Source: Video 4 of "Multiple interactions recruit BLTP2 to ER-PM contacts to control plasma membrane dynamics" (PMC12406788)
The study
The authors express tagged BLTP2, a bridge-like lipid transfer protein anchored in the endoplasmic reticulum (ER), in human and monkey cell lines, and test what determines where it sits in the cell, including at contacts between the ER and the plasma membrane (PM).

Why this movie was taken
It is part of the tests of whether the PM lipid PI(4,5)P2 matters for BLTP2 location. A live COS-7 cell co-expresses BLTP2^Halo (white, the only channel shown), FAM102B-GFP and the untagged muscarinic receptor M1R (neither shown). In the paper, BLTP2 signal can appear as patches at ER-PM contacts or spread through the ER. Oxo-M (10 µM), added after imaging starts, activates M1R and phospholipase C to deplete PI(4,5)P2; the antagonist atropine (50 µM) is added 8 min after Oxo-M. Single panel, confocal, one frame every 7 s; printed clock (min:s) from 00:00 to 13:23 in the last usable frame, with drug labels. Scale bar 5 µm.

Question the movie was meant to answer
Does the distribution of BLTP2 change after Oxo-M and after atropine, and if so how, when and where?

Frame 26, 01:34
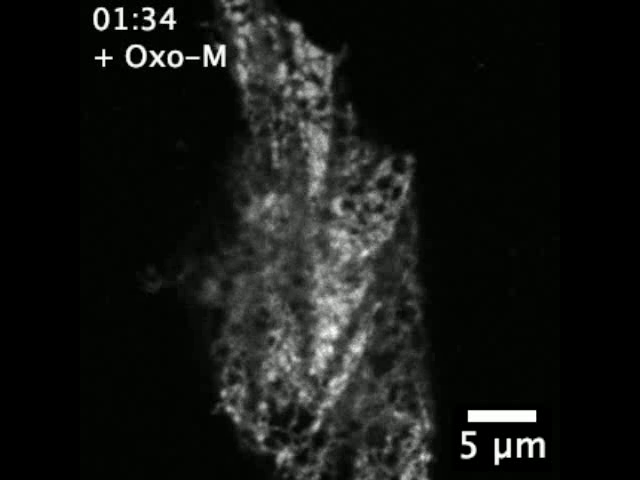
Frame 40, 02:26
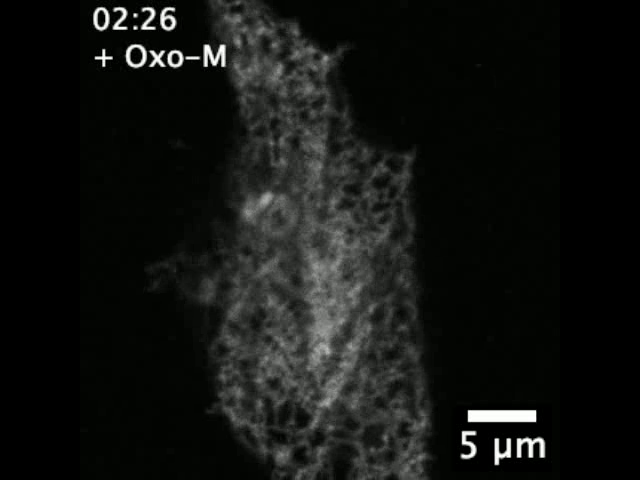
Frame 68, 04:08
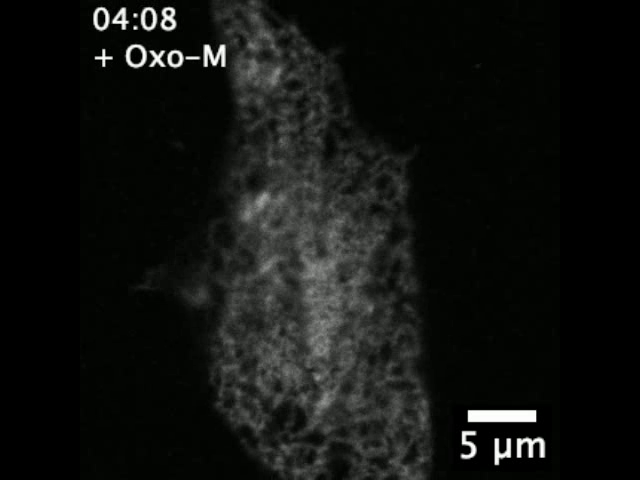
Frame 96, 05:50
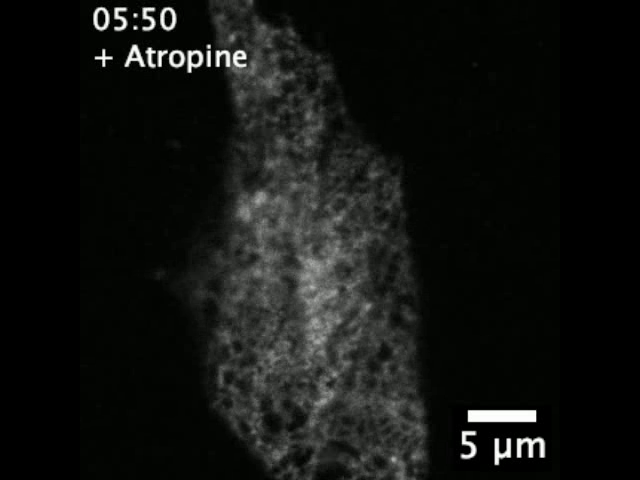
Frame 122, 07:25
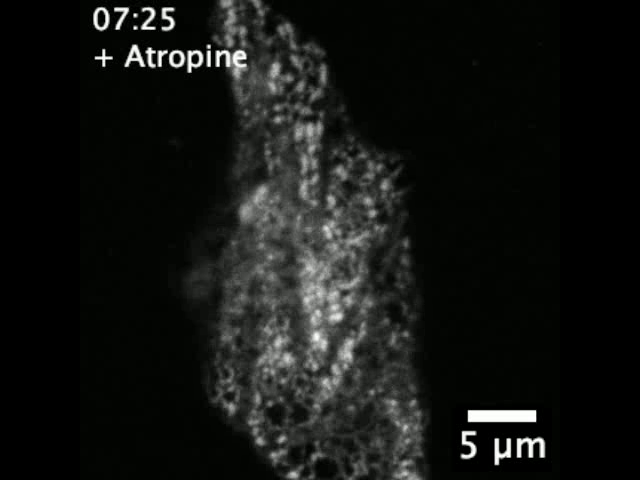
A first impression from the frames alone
Small bright spots at both ends of the oblique patch seem to survive depletion, and the patch re-forms between them. Seen: when the oblique patch has melted into mesh, a small spot near its former upper end can be picked out repeatedly (02:40, 03:46-04:37, 05:43-05:50), close to the spot at that end at rest. A bright tip at its lower end also remains (03:24-05:43). By 06:26 the patch is outlined again between these points, and a spot still marks its upper end at 11:40 and 13:23. The notes mention only the lower tip. Inference: a few sites may keep BLTP2 when PI(4,5)P2 is low, through a second PM partner, a protected lipid pool or dense adaptor, and may act as seeds or boundary markers. The upper spot is faint, and its identity between frames is not certain.

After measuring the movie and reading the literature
Bright leftover spots persist but do not seed
In one cell, when a BLTP2 patch melts into the ER network, two small brighter sites near its former ends stay in place for minutes, but about one in ten ER bright points do the same and the patch grows back from its middle, not from these sites.

BLTP2 is an ER protein held at the plasma membrane by FAM102B, which binds PI(4,5)P2. Oxo-M consumes that lipid and the bright patches of this COS-7 cell melt into the ER mesh; atropine brings them back. The first reader saw small spots survive at both ends of one oblique patch and proposed resistant sites that seed or bound its return.

What cannot be settled comes first: with BLTP2 as the only channel, ER density and residual contact cannot be told apart.

The spots are there. The upper one is followed through the depleted period, its worst-case contrast second among 364 tracked maxima, and registration places it within about two pixels of the resting spot. The lower one is a broader, less exceptional blob. Both are dimmer than the resting contacts.

They are not special: 32 of 298 mesh maxima are present in every depleted acquisition, against 2.5% of random pixels.

Seeding can be tested and fails. The middle of the patch rises at frames 114-126; the upper site rises at 160 and the lower never does, so 0 of 2 sites lead. Over the cell, 2 of 32 stable spots have risen by frame 126, against 8 of 32 matched for brightness. Residual contrast barely predicts recovery time: rho -0.08 and -0.10, the second nominally significant in the seed direction, against -0.44 for early-recovery contrast. In Video 3, with weaker depletion, stable spots also occur and again do not predict timing (rho 0.04).

The best reading, at about 60%, is that the sites are stable ER features that had hosted contacts. Evidence against it is real. Both sites were contact-bright at rest, the strongest stable maxima had positive local contrast at rest and early recovery, and the upper spot brightens briefly after atropine before dimming and then becoming a patch. I also expected ER spots to dim as patches regrow; only 8 of 32 did, so the dimming of these two is unexplained. Residual contact remains a serious rival at about one third.

The paper reports the bulk loss and return and shows three stills of this cell, without spots or recovery order. Partial resistance of a PI(4,5)P2-binding domain at ER-PM junctions is known for tubby, and pre-marked contacts for GRAMD2a. What is left as new is small: in one cell, individual BLTP2 bright points hold position through depletion but do not lead re-formation. The observation is sound; the proposed mechanism is not supported.

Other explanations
(1) Small residual ER-PM contacts from incomplete depletion or extra binding: about 33%. FOR: both sites bright at rest; upper brightens to 112 soon after atropine and is a patch again from frame 160; Video 3 retains patches. AGAINST: both lose signal while neighbouring patch grows; stable spots as a class are not significantly more contact-like at rest (p 0.15).
(2) Seeds or boundary markers: about 3%. AGAINST: 0 of 2 named sites recover before the patch body (114-126 vs 160 and never); only 2 of 32 stable spots, versus 8 of 32 matched, have risen by frame 126; median rise of those that recover 140 vs 134 (p 0.10). Residual contrast vs recovery time: rho -0.08 (p 0.09, n 502) and -0.10 (p 0.001, n 969), the latter weakly in the seed direction; also rho -0.17 (p 0.0002) for absolute depleted brightness. The same test gives -0.44 for early-recovery contrast, a partly circular positive control.
(3) Noise, random crossings, compression or drift: about 4%. AGAINST: 32/298 vs 2.5% of random pixels; tracking and registration agree. Cell thickness or focus may contribute to the lower blob.

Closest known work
NEAREST, PMC10445746 (opened, passages): tubbyCT at E-Syt3-rich ER-PM junctions decreases slightly but significantly less in clusters than in bulk PM on PI(4,5)P2 depletion; extra binding or limited phosphatase access suggested. Same idea of partial resistance; different protein, no recovery map. Left as new: only that individual BLTP2 bright points keep position in one depleted cell and do not lead re-formation.
PMC5823543 (opened, passages): GRAMD2a is reversibly depleted by Oxo-M and pre-marks contacts for STIM1; different protein and no resistant spots in the passages read.
PMC12406788 (opened): same cell, bulk loss and return only.
PMC5069484 (opened, passages): discusses small pre-existing junctions before store-operated extension.
PMC12270902 (opened, passages): BLTP2 and PE at ER-PM contacts; no Oxo-M/atropine in the hits.
PMC11839039 (preprint) and PMC10917420 (VAPA, focal adhesions): found, not opened.

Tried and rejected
A check contrast map was invalid (zero sigma along time); replaced in a check. Whole-frame phase correlation missed local retraction of about 12-16 px; replaced by dense registration. The lower track slides to a neighbour after frame 104, so fixed registered positions are used. Half-rise is ill-defined for the lower site, so a fixed-rise criterion was added. My first draft said the upper spot nearly vanished at frames 126-150 and that draining of the ER explains the dimming: fixed-position values show it stays above its ring, and most stable spots do not dim, so both were withdrawn. Registration may inflate rest-depleted correlation.

